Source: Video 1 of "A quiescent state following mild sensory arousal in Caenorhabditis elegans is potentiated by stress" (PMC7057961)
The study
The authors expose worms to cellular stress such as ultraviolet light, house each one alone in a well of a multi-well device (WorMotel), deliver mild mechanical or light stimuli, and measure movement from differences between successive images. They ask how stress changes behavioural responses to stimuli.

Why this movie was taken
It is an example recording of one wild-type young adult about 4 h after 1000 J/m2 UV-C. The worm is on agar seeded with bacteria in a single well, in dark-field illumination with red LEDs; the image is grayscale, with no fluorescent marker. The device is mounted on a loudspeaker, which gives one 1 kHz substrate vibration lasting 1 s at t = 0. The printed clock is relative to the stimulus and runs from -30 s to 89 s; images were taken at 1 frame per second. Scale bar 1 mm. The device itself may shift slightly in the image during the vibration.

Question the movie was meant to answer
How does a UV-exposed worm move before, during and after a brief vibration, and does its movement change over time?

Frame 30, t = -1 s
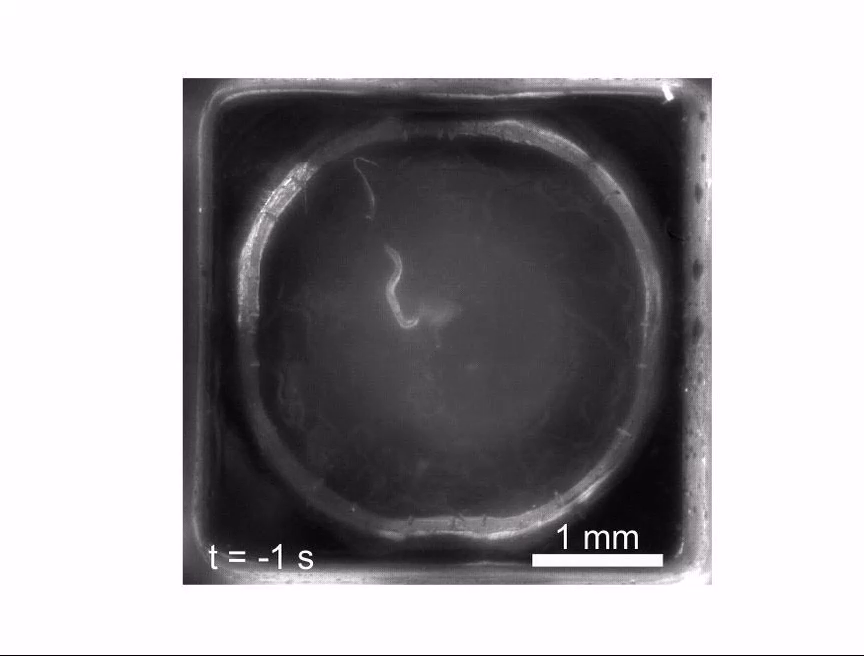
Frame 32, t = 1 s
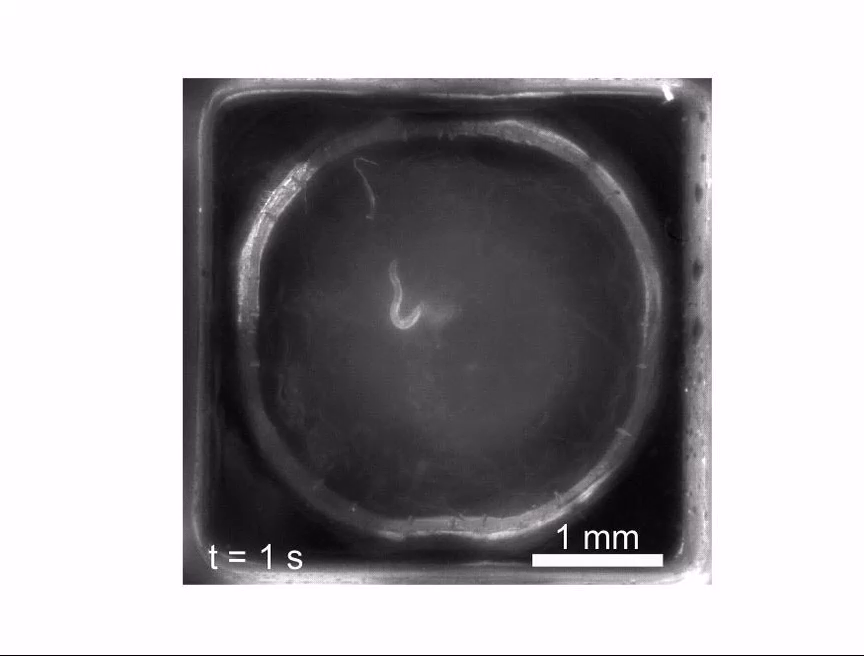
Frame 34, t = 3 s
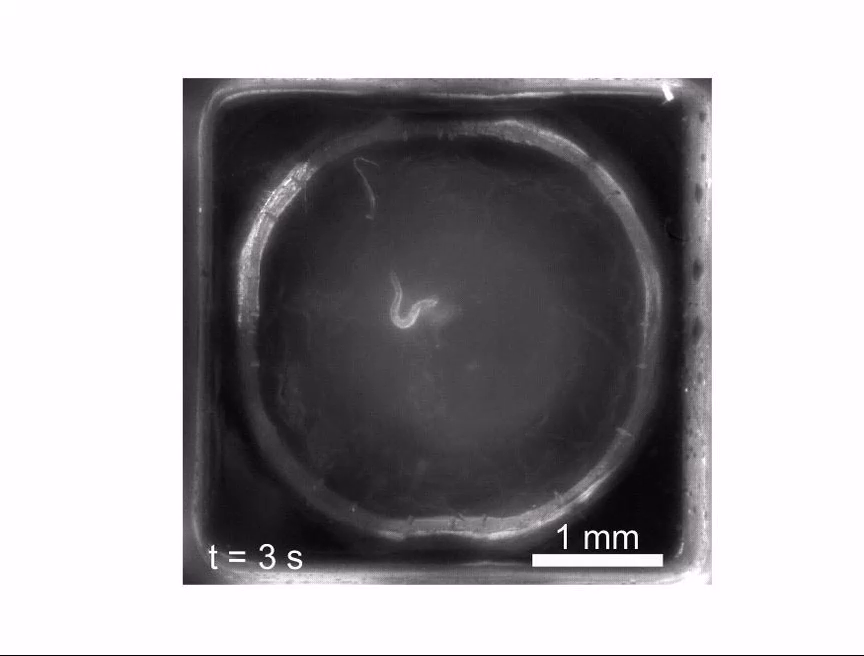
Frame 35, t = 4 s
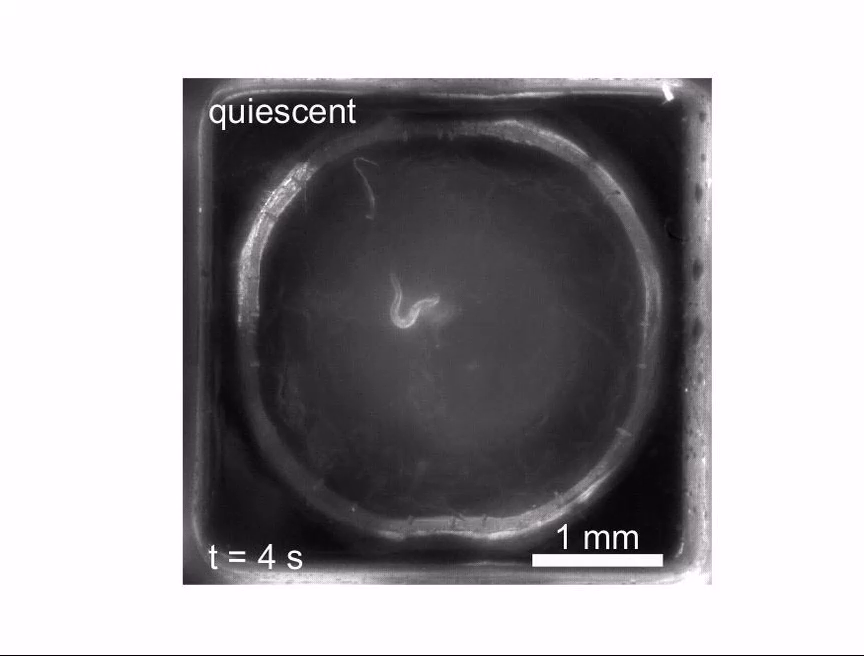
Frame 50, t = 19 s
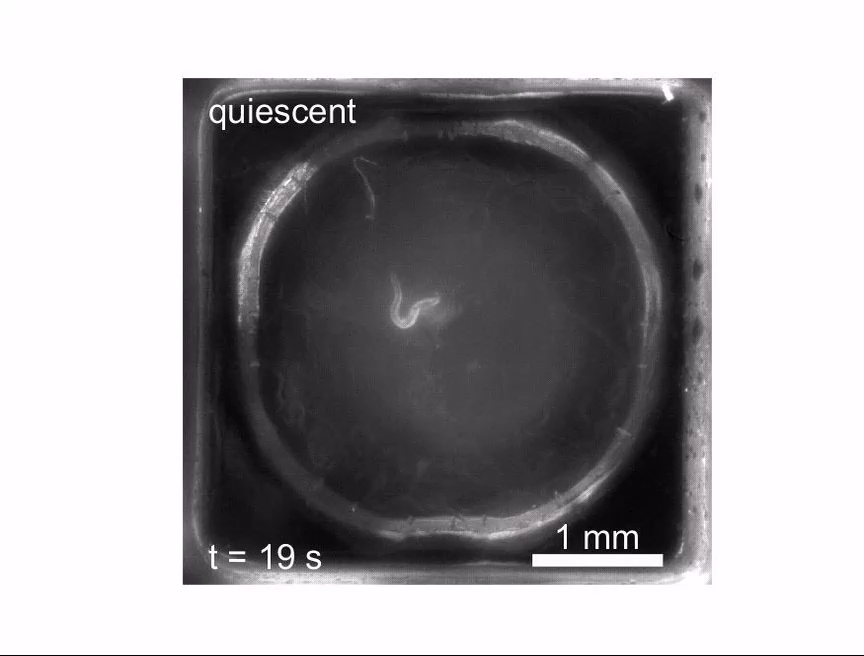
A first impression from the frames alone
A brief evoked movement is followed at once by a long, complete stillness, deeper than the pre-stimulus baseline. Frames: the worm slides along its track from about 0 to 3 s, nearly stops by 4 s, and keeps the same posture to about 20 s, scored quiescent in every sampled frame from 4 to 19 s. Before the vibration its longest visibly still spell was about 6 s. Established: arousal by a mechanical stimulus normally raises locomotion, and taps can leave awake worms faster for minutes. Inference: the stimulus or the evoked movement may itself trigger a distinct post-response quiescence, a rebound below baseline that stress could strengthen. ALA, RIS or other peptidergic inhibition are candidates. Rebound inhibition, a defensive freeze, or a chance dwelling pause are alternatives. One unexposed companion worm also stopped, so UV may modulate this behaviour and not create it.

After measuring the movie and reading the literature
Stressed worm moves when shaken, then freezes
One worm exposed to ultraviolet light moved for about four seconds when its dish was vibrated and then held still for about 16 seconds, which is the behaviour, post-response quiescence, that this paper was written to describe.

Two things cannot be tested here: whether the vibration caused this pause, because the clip holds one worm, one stimulus and no sham trial, and which neurons acted. Within those limits the observation holds, and the proposal is supported by the source paper, whose subject it is.

A worm exposed to ultraviolet light about four hours earlier received a one-second vibration. It moved at once, most strongly at 1 s, and had almost stopped by 4 s. No worm pixel then changed above threshold between successive frames until 22 s. Comparison with the image at 5 s shows real immobility to about 20 s and slow creeping afterwards. The pause is chiefly longer, not deeper: its residual signal is only slightly below that of the worm's own earlier still frames. At the strictest threshold, 14 of 16 frames in the pause still pass. Repeated frames and device shift were excluded.

The first reader asked whether spontaneous movements end in equally long stillness. In this worm they do not: 0 of 13 spontaneous bouts was followed by so long a still run, at any of three thresholds. The evoked bout was also the largest, however, so its size is not matched, and about half of the pre-stimulus frames were already still.

Of two unexposed companion worms, one stopped for 11 to 15 frames and one did not stop. The one that stopped had already begun moving a second before the stimulus and drifted slightly during its stop, so it is weaker support. No second ultraviolet-exposed single-worm movie was supplied.

The paper names this behaviour post-response quiescence and cites this movie as its example. In 22 exposed animals quiescence rises after vibration from two to eight hours after exposure, and not significantly in controls. Simulated synchronisation of ordinary pauses does not reproduce the rise. The requirement for ALA, RIS and neuropeptide signalling was shown in animals overexpressing EGF, not after ultraviolet light. Most other stressors gave no significant increase, so stress in general should not be claimed. Sleep rebound is disfavoured, because responsiveness is kept and paired stimuli give less quiescence; defensive freezing is discussed by the authors as a function.

The nearest independent work is quiescence after weak vibration in larval lethargus, which the authors report they did not reproduce. Nothing new remains: this is a correct, independent rediscovery of the paper's main result.

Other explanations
1. Chance dwelling or sleep-bout pause: this worm pauses often (0.52 of pre-stimulus frames), but 0 of 13 spontaneous bouts gave so long a pause, and the population average rises. About 0.15 for this single pause; one trial cannot exclude it.
2. Synchronised ordinary bouts: simulations give a much smaller or shorter peak (Suppl. Fig. S4). Unlikely.
3. Sleep rebound: animals in PRQ respond at least as well, and paired stimuli give less PRQ (Fig. 5e,f). Unlikely; this part of the first reader's wording is not supported. Suppl. Discussion and the S13 caption report no PRQ in L4 lethargus.
4. Defensive freezing: a possible function of PRQ discussed by the authors, not an alternative to it; untested.
5. Energy saving after exertion: longer stimuli give more movement and less or no PRQ (Fig. 5b,c, S12). Unlikely. But the evoked bout here is the largest, so movement size is not controlled in this clip.
6. Artefact: no repeated frames, no shift at the stop, worm posture held in cumulative differences. Excluded.

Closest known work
Nearest: PMC7057961 (opened; the source): same finding, same movie, same name. Nothing is left as new.
PMC4273442 (opened, passages): in larval lethargus a 0.4 s, 1 kHz vibration gives a brief reversal then enhanced quiescence, read as homeostasis. Different stage, no UV. The source did not reproduce it (S13 heading).
PMC6736843 (opened, passages): optogenetic RIS activation stops adult locomotion with posture held. No vibration or stress.
PMC12205622 (abstract; one passage): capture by a fungus induces quiescence involving ALA, RIS and mechanosensation. Continuous capture, not a 1 s stimulus.

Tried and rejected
Repeated frames: none in the worm mask. Device shift: at most 0.05 px in the main movie, up to 0.15 px in Video 2. Slow motion hidden below threshold: absent to about 20 s in the main movie, present from 22 s and present during the stop in Video 3. Threshold choice: same ordering at every setting tried. Equal stillness after spontaneous bouts: 0 of 13 in the main movie. 'Deeper' as lower per-frame movement: only marginal. Video 4 as an independent test: rejected, baseline already still.

